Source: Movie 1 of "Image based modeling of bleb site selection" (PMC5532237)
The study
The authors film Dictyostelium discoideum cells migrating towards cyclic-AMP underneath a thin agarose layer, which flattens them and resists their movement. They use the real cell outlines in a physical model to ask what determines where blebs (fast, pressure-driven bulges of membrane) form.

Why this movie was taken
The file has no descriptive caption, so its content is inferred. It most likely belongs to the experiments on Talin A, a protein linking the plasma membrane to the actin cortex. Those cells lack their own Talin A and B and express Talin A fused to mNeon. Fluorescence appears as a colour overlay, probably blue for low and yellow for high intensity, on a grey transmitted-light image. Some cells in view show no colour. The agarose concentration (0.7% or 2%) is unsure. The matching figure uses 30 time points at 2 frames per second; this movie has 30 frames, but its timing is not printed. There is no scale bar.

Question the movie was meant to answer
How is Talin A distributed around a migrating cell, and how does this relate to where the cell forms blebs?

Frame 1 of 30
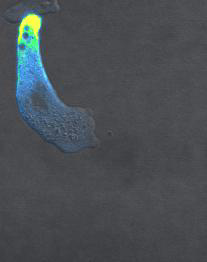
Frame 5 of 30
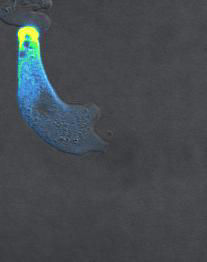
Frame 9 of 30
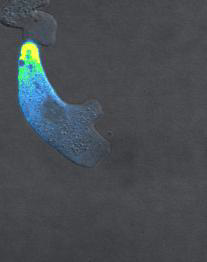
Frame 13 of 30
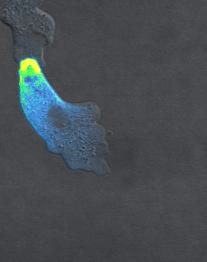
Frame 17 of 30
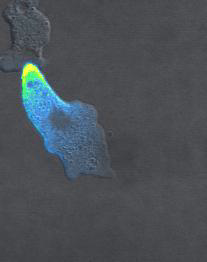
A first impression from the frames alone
The most extended concave membrane stays quiet where Talin A lines it, while concave membrane without a rim fills. Seen: the inner bend between tail and body is the longest concave stretch of outline through about frame 13. It carries a continuous Talin A rim and stays smooth. Rim-free hollows at the front fill abruptly by frames 9, 13 and 17. On the inner flank itself, the fast bulge of about frames 14-16 starts where the rim ends. Inference: one cell offers a natural comparison in which concavity alone does not trigger protrusion and Talin A may veto it. The earlier notes treated curvature and Talin A mainly as separate factors. The inner bend has gentler local curvature than the notches, and the flank is far from the leading edge, so polarity is a confounder.

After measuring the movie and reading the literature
Talin-lined bend stays quiet, as authors showed
In one crawling amoeba, the inward-bent side lined with the anchoring protein Talin hardly bulged while hollows at the front filled suddenly, but the paper already reports this pattern, and Talin cannot be separated here from distance to the front.

What counts against the proposal comes first. A Talin veto of concave membrane predicts a negative curvature-by-Talin interaction once position is held. I ran that test in two movies, one cell each, and found none: +0.73 (95% -0.05 to 1.60) and +0.01 (-0.18 to 0.16). Graded Talin, an actin marker and many cells are needed for cause and are absent here.

The contrast in motion is real. A Dictyostelium cell bent like a boomerang has a long inner flank beside its tail and short hollows at its front. Of 23 protrusion events starting in frames 1-17, none had a strong Talin rim and one lay on the inner bend. The lined flank never moved more than 2.7 px in a step; front hollows filled by 4-10.5 px. The one shoulder bulge, at 13->14, rose where the rim fades, then stopped.

The geometry differs from the description. The lined flank is gently concave (12-32 degrees); the real bend is the corner ahead of it, where the rim fades (33-82 degrees). The front notch turns 74-116 degrees once touching debris is removed. Low Talin plus concavity is not sufficient: the notch waited about eight frames for its main filling. The corner was quiet in frames 1-6 with little rim contrast, although its absolute Talin signal was about three times the notch's.

Rim and position are nearly interchangeable (Spearman -0.89 and -0.94). In the main movie, position predicts movement and rim does not reduce it. Movie 2 disagrees: there rim predicts less movement even with position included (-0.65, -1.20 to -0.28), which suits an additive Talin effect. One late event also breaks the pattern: at frame 29 a concave, rim-lined flank segment advanced 4 px (1 of 37).

The source paper already contains the finding. Its introduction says concave uropod flanks do not bleb. Figure 3e shows geometry wrongly predicting rear sites. Figure 4a2 plots this same cell with its inner flank high in Talin. Figure 5 combines a linker gradient with geometry, and talin-null cells bleb at sides and rear.

My reading, an inference, is ordinary front-rear polarity to which Talin A may contribute. The only unreported detail is that a flank bulge began at the rim's end, seen once; many flank events matched for curvature and position would be needed.

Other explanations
(1) Talin A restrains protrusion additively, wherever it is. For: Movie 2 rim coefficient negative with position held; 0 of 64 and 1 of 37 events at high rim; paper: talA/B nulls bleb at sides and rear (legend a check, image). Against: main-movie rim coefficient is not negative (+0.85, -0.01 to 1.67); frame-29 event on a rim-lined concave flank. About 50% as a contributor.

(2) Talin A specifically vetoes concave membrane (first reader's idea). For: the bulge beyond the rim, one event. Against: no negative interaction in 2 of 2 movies. 15%.

(3) Curvature alone. For: flank is gentler than notch; concavity effect in Movie 2. Against: notch waited about 8 frames; the corner beside the bulge (k about -0.13 at frame 15) stayed put; 4 of 23 events on concave segments. 10%.

(4) Actin, myosin or PIP2 polarity with Talin A as marker. Not testable: no second channel. May underlie the preferred explanation.

(5) Display artefact. The overlay is colour-mapped, chroma-compressed and saturated in the tail, so rim values are ordinal. It cannot make the flank quiet, because motion comes from the outline. 5%.

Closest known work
- PMC5532237 (source; opened), nearest. Same: uropod flanks are concave and quiet, explained by a Talin gradient, with this cell plotted. Differs: gradient along the cell axis, no local rim test. Left as new: only the position of one bulge at the rim's end.
- PMC9037949 (passages opened). Same: linkers localise blebs to the front, negative curvature helps detachment. Differs: studies myosin and cortex gaps.
- PMC12699424 (opened, a check, but only a 2,881-character record; no match for curvature). Abstract: TalA and blebbing, linkers directing blebs to the front. Differs: models bleb expansion.
- PMC6449030 (abstract only): distinct talin A and talin B distributions.
- Tyson et al., cited in the source as ref. 21 (not found in a check, not opened): blebs prefer negative curvature, as the source summarises it.

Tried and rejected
- First segmentation leaked into the background; replaced.
- My first notch angle included debris fused to the outline; corrected.
- I first read the Movie 2 bulge at frames 1->2 as a high-rim flank counterexample. At event level it does not meet the high-rim or rear criteria (not in that list), so it is withdrawn.
- High-rim strongly concave points in the main movie showed 14-16% large displacements. They include the rear, where the outline merges with a neighbour; with a wider rear exclusion 1 of 37 events is high-rim.
- The foremost-bin high-ratio group (11 points, 91% moving) is too small to use.
- Drift negligible; grey-level steps between frames were subtracted.

